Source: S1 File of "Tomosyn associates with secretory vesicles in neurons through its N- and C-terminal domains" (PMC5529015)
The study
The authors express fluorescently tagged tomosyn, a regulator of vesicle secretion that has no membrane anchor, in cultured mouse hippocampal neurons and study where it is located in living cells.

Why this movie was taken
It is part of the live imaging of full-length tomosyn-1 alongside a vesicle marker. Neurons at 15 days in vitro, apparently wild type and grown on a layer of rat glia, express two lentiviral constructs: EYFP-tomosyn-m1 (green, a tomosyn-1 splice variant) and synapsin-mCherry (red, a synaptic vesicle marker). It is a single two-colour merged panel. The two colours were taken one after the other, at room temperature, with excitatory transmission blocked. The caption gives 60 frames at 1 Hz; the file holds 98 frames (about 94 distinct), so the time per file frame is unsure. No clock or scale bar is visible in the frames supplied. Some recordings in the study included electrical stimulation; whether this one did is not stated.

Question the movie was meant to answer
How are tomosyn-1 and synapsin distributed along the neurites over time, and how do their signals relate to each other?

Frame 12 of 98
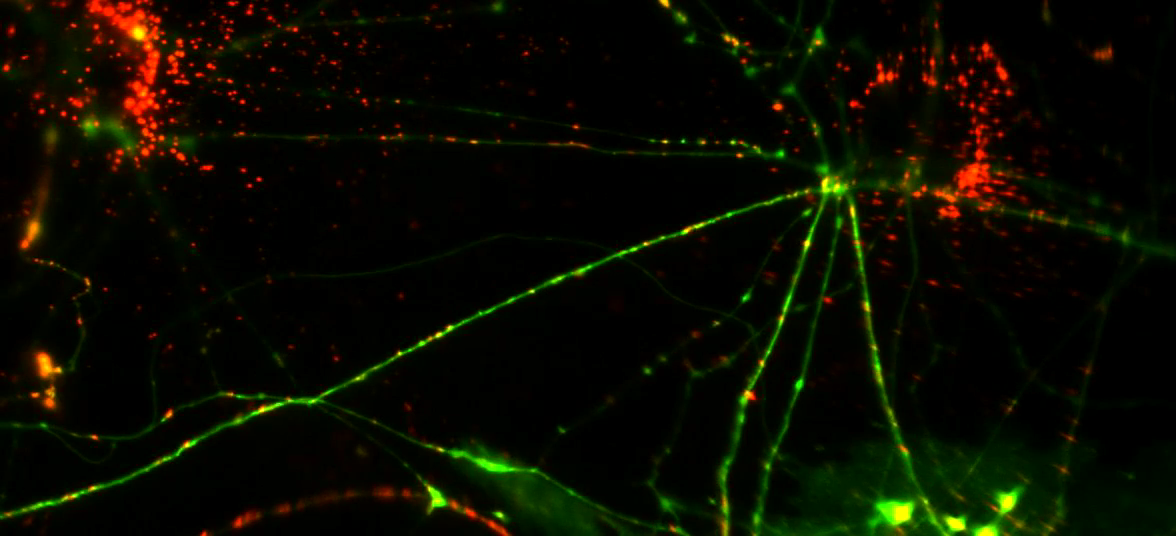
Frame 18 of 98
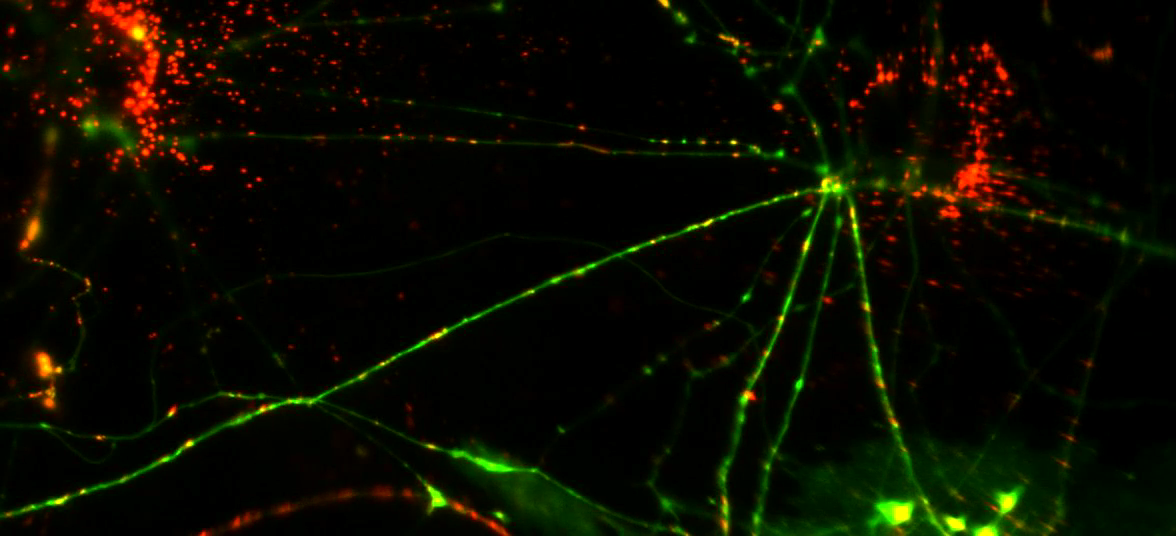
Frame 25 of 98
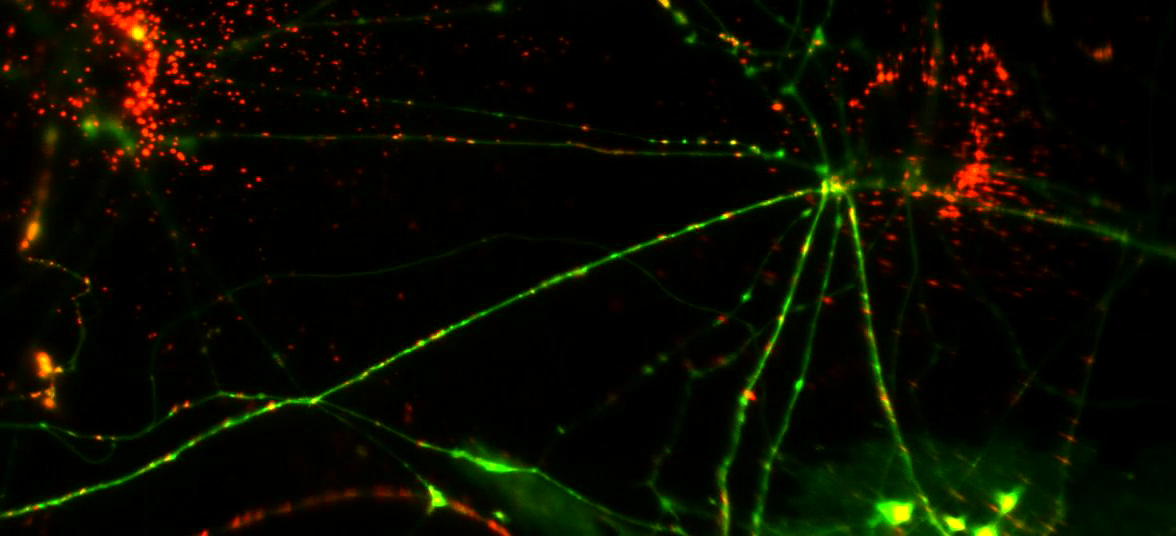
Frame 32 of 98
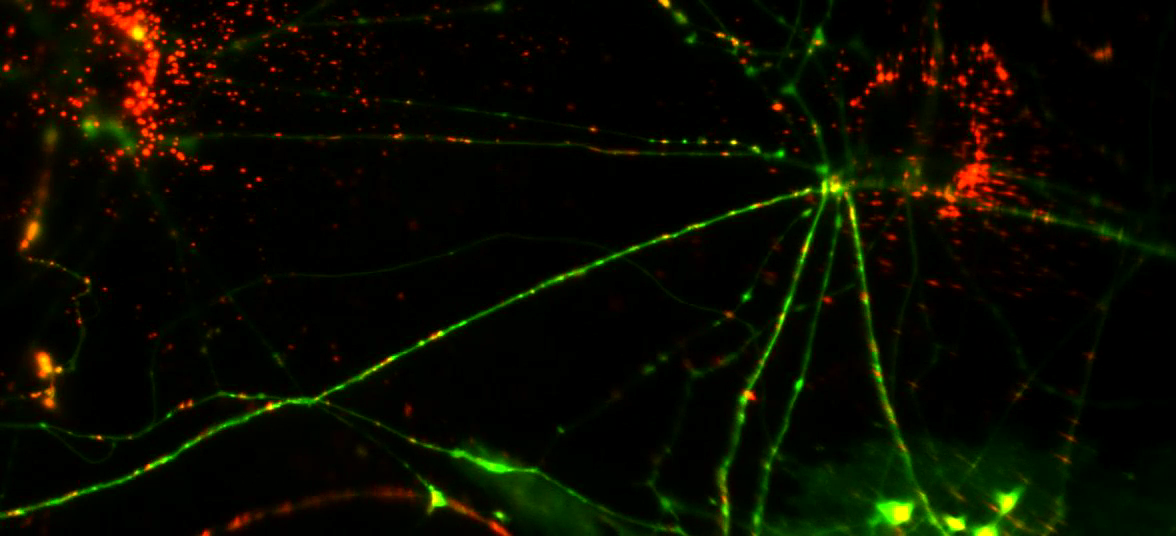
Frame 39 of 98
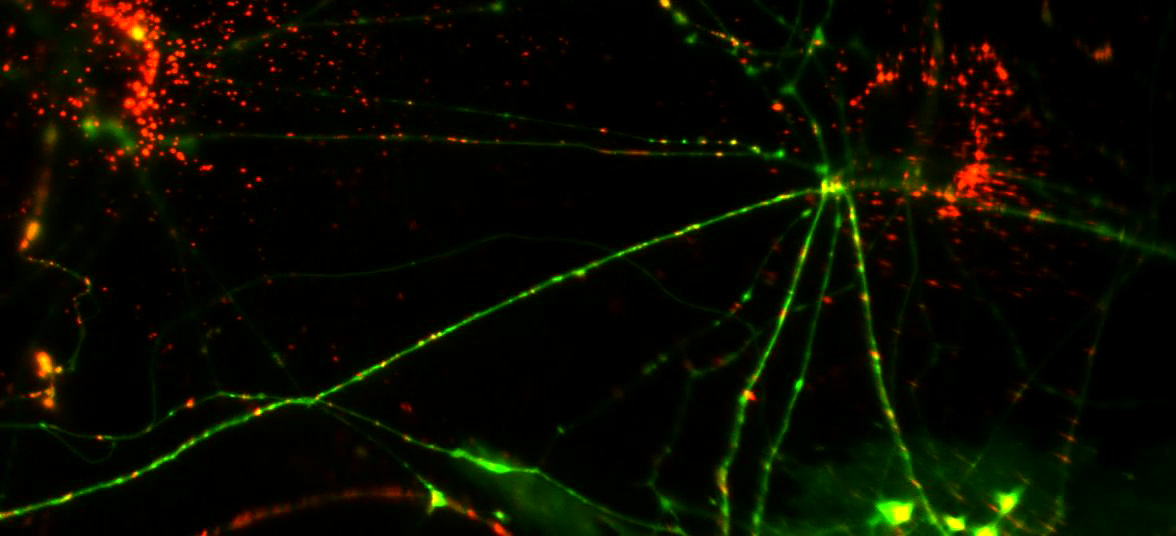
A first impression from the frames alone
A passing packet takes most synapsin from a bead while much of its tomosyn stays. Seen: a dim synapsin packet overlaps a resident double-labelled bead at about frames 18-23. From about frame 25 a brighter synapsin spot lies on the junction side, and the bead left behind is dim and mainly tomosyn. Established: mobile vesicles are exchanged between boutons (PMC2908741). Inference: synapsin-coated vesicles, or synapsin alone, left the bead, while much of its tomosyn was held by something other than those vesicles, such as plasma-membrane SNAREs or varicosity cytosol. Separating the two proteins at one site within seconds is a more direct test than average colocalisation.

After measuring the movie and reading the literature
Passing vesicle packet empties a bead's synapsin
In one event, a moving packet of synaptic-vesicle marker crossed a small double-labelled bead and left with roughly four fifths of the bead's displayed synapsin signal, while about three quarters of its tomosyn signal stayed behind.

This is one event, with no clean repeat. The tests that would identify what held the remaining tomosyn cannot be run on these movies, and exact conservation rests on display values being linear, which is unknown.

The event itself is clear. On a thin, isolated branch a bead holding synapsin and tomosyn sat still while a synapsin-rich packet approached, overlapped it for about 4-5 s and moved on. The file stretches about 60 one-second images into 98 frames.

Afterwards the bead had lost 81% of its synapsin signal but 24% of its tomosyn signal, and stayed so. Among 100 stable double-labelled spots the median synapsin ratio was 0.96; this bead was the lowest at 0.19. Focus or bleaching cannot explain that. The greater loss of synapsin held at every display exponent tried.

If the display is linear, the packet gained 0.94 (0.83-1.05) of the synapsin the bead lost, and kept it. At other exponents that figure runs from 0.77 to 2.38, so the first reader's conservation test is passed only conditionally.

The first description needs two corrections. The packet was broad, not weak: its total synapsin was about 1.7 times the bead's. And some tomosyn left too. The packet's tomosyn rose by about half, though this is only 70% of the bead's loss, and the bead lost more tomosyn per synapsin (0.35) than the packet carries (0.24), so green is not fully accounted for.

The simplest account, an inference, is that the bead's vesicle cluster joined the packet, exposing tomosyn not attached to those vesicles. Soluble tomosyn in a swelling is the plainest candidate; another organelle is next, since most mobile tomosyn puncta here carry NPY. The residue later drifts along the branch, mildly against a fixed membrane anchor. The same packet passed two other structures without emptying them.

The kind of event is known. The paper describes splitting and merging and shows kymographs, and PMC2908741 states that transiting packets readily acquire vesicles from synapses. What remains new is one two-colour example of unequal departure. Four truncated-construct movies gave no clean repeat, and three other red-losing spots here were sliding, splitting or crowded.

Verdict: a new example of known vesicle exchange, with a modest, single-event clue that bead tomosyn is not all on synaptic vesicles.

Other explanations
1. Focus change, bleaching or scaling of the whole image. Against: median red ratio of 100 stable spots is 0.96, this bead 0.19; widths little changed. <3%.
2. Packet passes over the bead without exchange. Against: lasting bead loss and packet gain. <3%.
3. Incoming packet stays and the bead's cluster leaves. Against: departing object brighter than either, residue weaker than both. About 3%.
4. Synapsin protein moves without vesicles. Not excluded; synapsin is peripheral. Some accompanying tomosyn favours cluster transfer. About 10%.
5. Residual green is soluble EYFP-tomosyn in a swelling. For: the paper reports diffuse tomosyn, and a larger nearby bead is nearly all green. Leading account of the residue; untested.
6. Residual green is a dense-core-vesicle or other organelle cluster. For: 81% of mobile tomosyn puncta carry NPY and only 24% synapsin; the residue later drifts. Untested.
7. t-SNARE or membrane anchoring (first reader). No direct support; late drift mildly against. Untested.
8. EYFP bleed-through in the residual red: changes only the size of the remaining 19%.

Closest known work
NEAREST: PMC2908741 (opened). SypI-Dendra2 packets 'can readily acquire vesicles from synapses', with merging and shedding. Same: pick-up by a transiting packet. Differs: integral vesicle marker, no tomosyn, no second protein left behind.
PMC5529015 (source, opened): splitting and merging of tomosyn/synapsin puncta; no two-channel accounting at one bead.
PMC10495110 (opened): tomosyn at synapses and on dense-core vesicles; supports more than one location, no live separation in the passages read.
PMC7578807, PMC10209458, PMC10593750, PMC10965968: title and opening only.
LEFT AS NEW: one two-colour example in which synapsin and tomosyn leave a bead in unequal proportion.

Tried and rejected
Needed but impossible here: raw linear stack, volume marker, NPY or integral vesicle channel, a comparable isolated bead with SNARE-domain-deleted tomosyn. Display non-linearity was tested and weakens the exact conservation claim.
A check's path missed the bead, and checks used misplaced controls; this gave a false fall in packet red after frame 44, corrected in a check. The step-loss scan is too permissive on crowded neurites to count events. The wide-window green sum fell from about 3300 to about 2050, more than the aperture sums allow; I attribute this to diffuse corridor green but it counts against green balance. Stimulation at 30 s, if used, would follow the encounter (about 12-17 s).

